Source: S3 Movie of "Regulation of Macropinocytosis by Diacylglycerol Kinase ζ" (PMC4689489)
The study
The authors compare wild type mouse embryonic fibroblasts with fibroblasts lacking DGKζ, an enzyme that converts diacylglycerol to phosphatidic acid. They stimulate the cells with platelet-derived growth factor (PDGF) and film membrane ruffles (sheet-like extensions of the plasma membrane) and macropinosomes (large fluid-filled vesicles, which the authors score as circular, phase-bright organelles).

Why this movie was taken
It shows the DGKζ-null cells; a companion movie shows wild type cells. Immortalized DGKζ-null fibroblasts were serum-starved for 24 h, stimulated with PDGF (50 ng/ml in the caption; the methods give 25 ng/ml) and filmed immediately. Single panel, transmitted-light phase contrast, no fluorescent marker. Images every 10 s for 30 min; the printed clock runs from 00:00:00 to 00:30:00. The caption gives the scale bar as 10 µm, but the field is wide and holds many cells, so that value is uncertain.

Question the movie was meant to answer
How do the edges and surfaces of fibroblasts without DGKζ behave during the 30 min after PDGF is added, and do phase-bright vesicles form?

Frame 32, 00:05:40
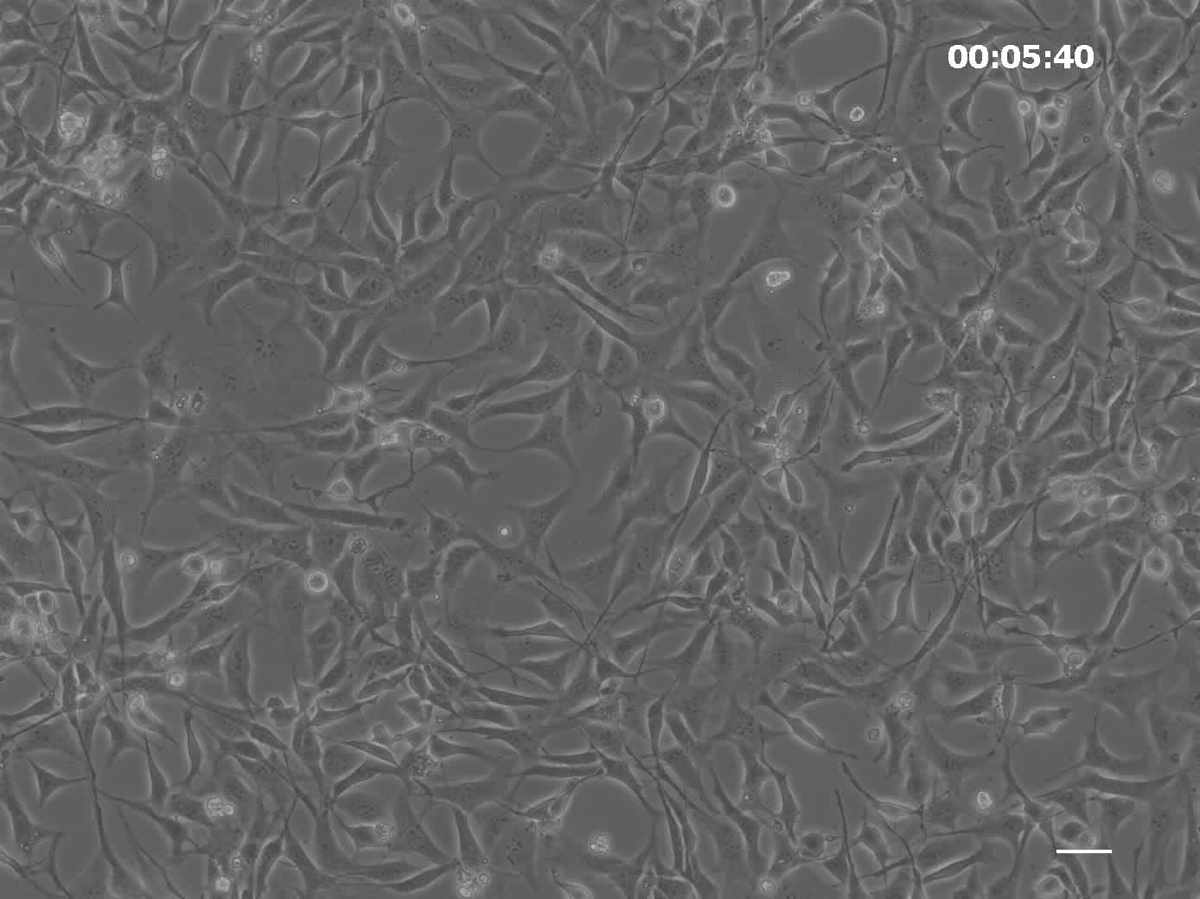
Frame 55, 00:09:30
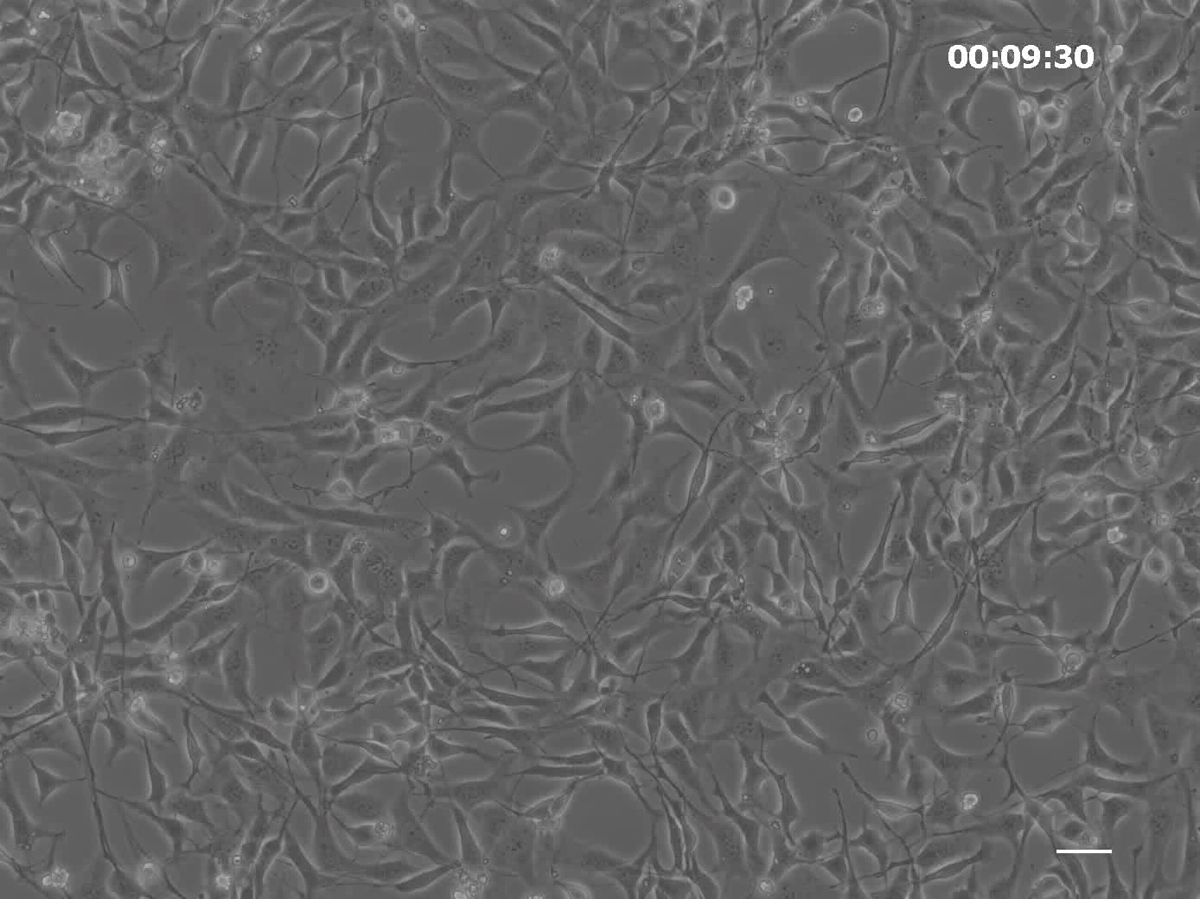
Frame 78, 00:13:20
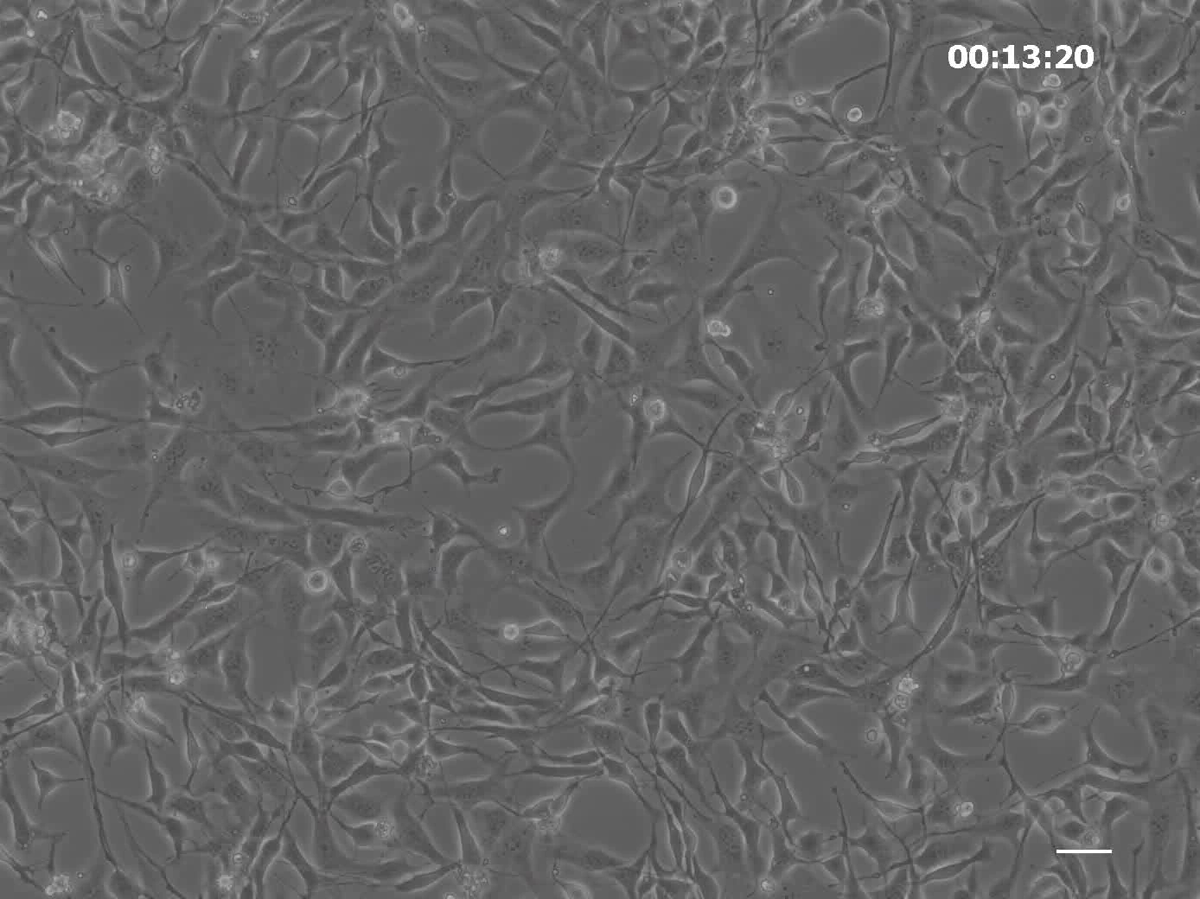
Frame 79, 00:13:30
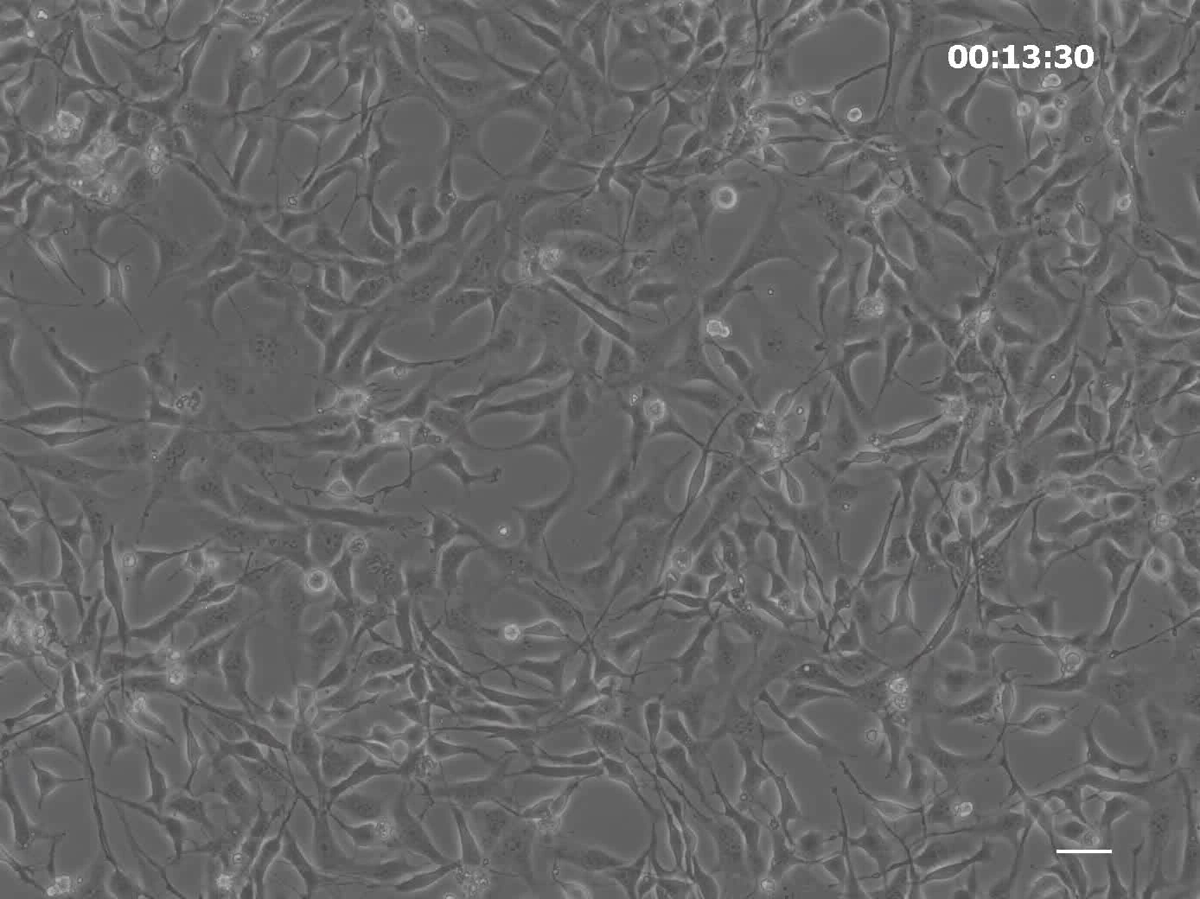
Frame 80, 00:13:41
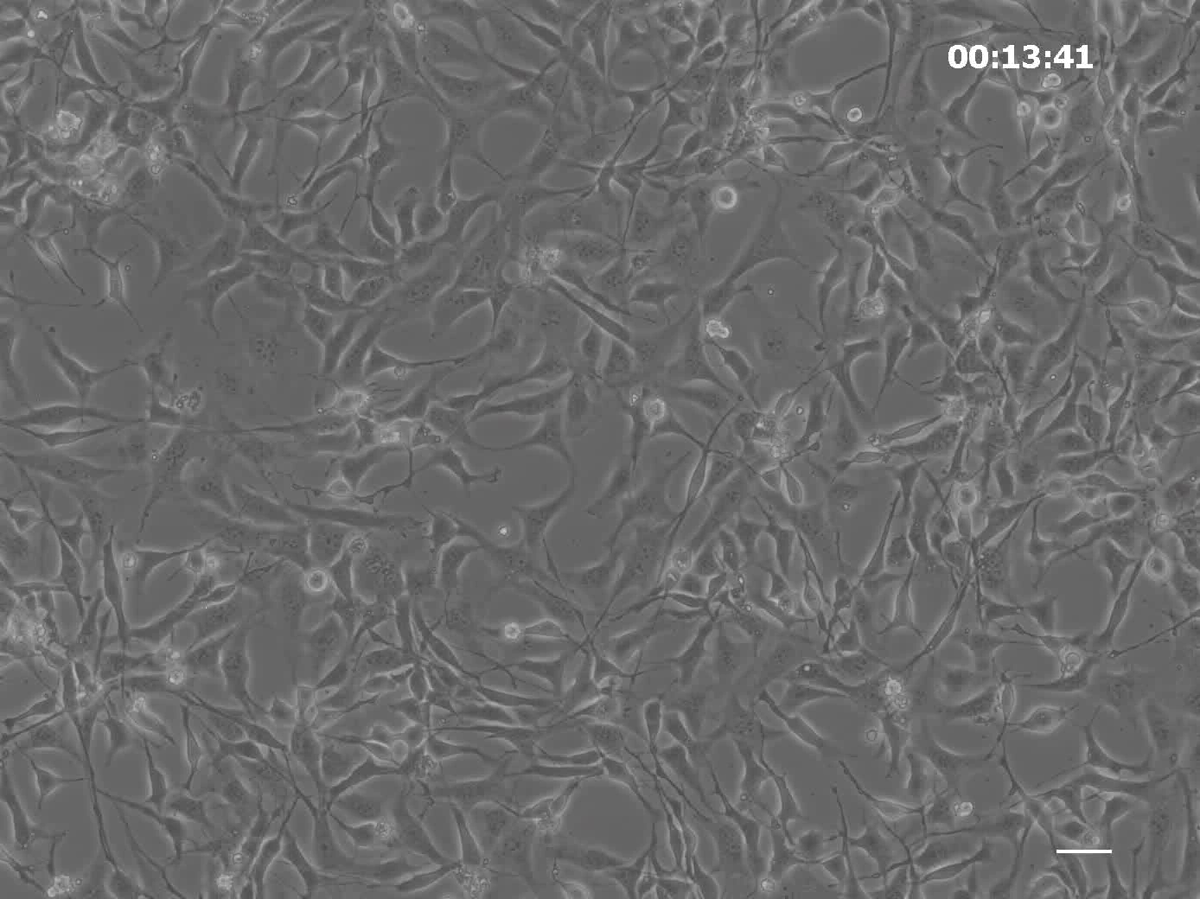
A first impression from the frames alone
A DGKζ-null cell completes a probable ruffle-to-macropinosome sequence, and one merged vesicle then persists. Seen: changing dark folds from about 5:30 draw into a dark cluster. Bright bodies appear in it by about 8:20 to 9:30 and become one vesicle by about 12:40. A small bright vesicle is still in this cell late in the movie and no new folds appear. Established: macropinosomes form from ruffles, fuse with one another, and usually mature and shrink. Inference: loss of DGKζ may lower the chance that a cell starts this programme more than it blocks closure or fusion. Persistence for over 15 minutes could mean slow maturation, but that is a guess from one cell.

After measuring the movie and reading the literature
Mutant fibroblast still turns ruffles into drinking vesicles
One fibroblast lacking DGKζ folds its surface, forms bright vesicles that appear to merge, and keeps the product to the end of the film; 16 of 18 comparable vesicles in normal cells also lasted, so its long life does not point to slow processing.

What cannot be tested comes first. These are phase-contrast films without a tracer, one null movie exists, and it ends at 30 min. Fluid content, maturation stage and cause are therefore outside reach.

Seen, in one null cell: dark folds are visible once focus is restored at frames 30-31 and gather into a cluster. From about 7:30 bright round bodies appear inside it. Two approach and become one at about 12:40, and that one is detected to the last frame (128 of 136 frames from birth). The better-focused opening frames show no such body, and a drifting bright clump leaves the area well before. The start of folding falls in defocused frames and cannot be timed. Fusion is the likelier reading because the single body is first elongated and then round, but brightness sums are too noisy to prove it.

This is the expected course of macropinocytosis. Ruffle areas giving several vesicles, and fusion of neighbours, are established in other cells.

The slow-maturation idea was tested against wild type film S1. The detector gave 22 newly formed tracks with enough film left. I viewed each; 18 look like vesicles, and 16 of those 18 last to the end, one fading and one lost when a bright object enters. The clear null vesicle keeps 0.76 of its peak strength after 15-17.5 min; the 16 wild type survivors span 0.54-0.93 with median 0.825, and 6 lie below the null. The 40x wild type film also shows lasting vesicles. Results that point the other way: looser cutoffs give lower wild type survival, 18 of 27 and 21 of 37, with non-vesicles included. In S4, a wild type cell overexpressing DGKζ, a vesicle collapses into tubules within about a minute. So persistence is common in untransfected wild type cells here, not universal, and one long-lived null vesicle gives no evidence of slow maturation.

The second inference, that DGKζ loss affects starting more than closing, is untested: one event shows only that closure can occur. The authors scored ruffle-to-macropinosome transitions and concluded that a step after ruffling is impaired too.

The paper already plots null cells making fewer and smaller macropinosomes (Fig 1) and mentions merging as an unpublished observation. What remains is a small lifetime comparison resting on one clear and one weak null event. No absolute sizes are given, because the movie scale bars conflict with the stated objectives.

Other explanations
1. Slow maturation caused by DGKζ loss: about 0.06. For: at least 22 min life in one null cell; in S4 a wild type cell overexpressing YFP-DGKζ resolves its vesicle into tubules within about 1 min, though that is one cell, overexpression, one optical plane and another microscope. Against: 16 of 18 untransfected wild type vesicles last too. A difference after 30 min is untested.
2. Floating debris or a bleb on the cell: about 0.04. For: a bright cluster drifts near at frames 2-15. Against: it leaves the crop at the left by frame 16; bodies grow in place 28 frames later inside dark folds.
3. Older vesicle revealed by refocusing: about 0.02. Against: none there in frames 1-14 or 31-41.
4. Sub-rival for the merge only, overlap or loss of one body rather than fusion: about 0.25. For: brightness sums scatter by about 50%. Against: elongated then round, and single for 100 frames.
5. DGKζ loss lowers starting but spares closure: untested here. The paper concludes there is also a defect after ruffling, which speaks against it; this event shows only that closure is not abolished.

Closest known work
PMC4689489 (opened; source, nearest): same cells and stimulus; null cells make fewer, smaller ruffle-derived macropinosomes. Left over: an image-by-image null sequence and a lifetime comparison, neither shown there. PMC8355319 (opened passages): macrophages; one ruffle area frequently makes several macropinosomes, and adjacent ones tubulate and fuse; same sequence, other cell type, no DGKζ. PMC4179697 (opened passages; review): homotypic fusion of early macropinosomes; in A431 cells they never fuse with lysosomes, so fate depends on cell type. PMC8042443 (opened passages, same group): Rac1 and RhoA activity in DGKζ-null fibroblasts; the passages opened give no null macropinosome lifetime.

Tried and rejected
Genotype difference in event counts: the strict detector kept 1 spot in S3 and 43 in S1 (22 early enough to follow). Not used as an effect size: cell density, contrast, focus and apparent magnification differ, and most looser S3 hits are debris, cell edges or bodies already present (a check sheet). Late size as a maturation measure: rejected because of the edge halo. Wild type detector count of 17 of 22: replaced by 16 of 18 after viewing every track, since 3 were cell edges and 1 ambiguous. 'Persistence is the rule in wild type': narrowed to S1 and S2 after S4 showed a short-lived vesicle. Absolute size: rejected. Bars are 55-56 px in S1, S2 and S3 and all captioned 10 µm, yet Methods give a 40x and a 10x objective. If S2 is 40x and S3 10x, a copied bar would make bar-based S3 areas about 16-fold too small; inference, and whether published areas are affected cannot be told.

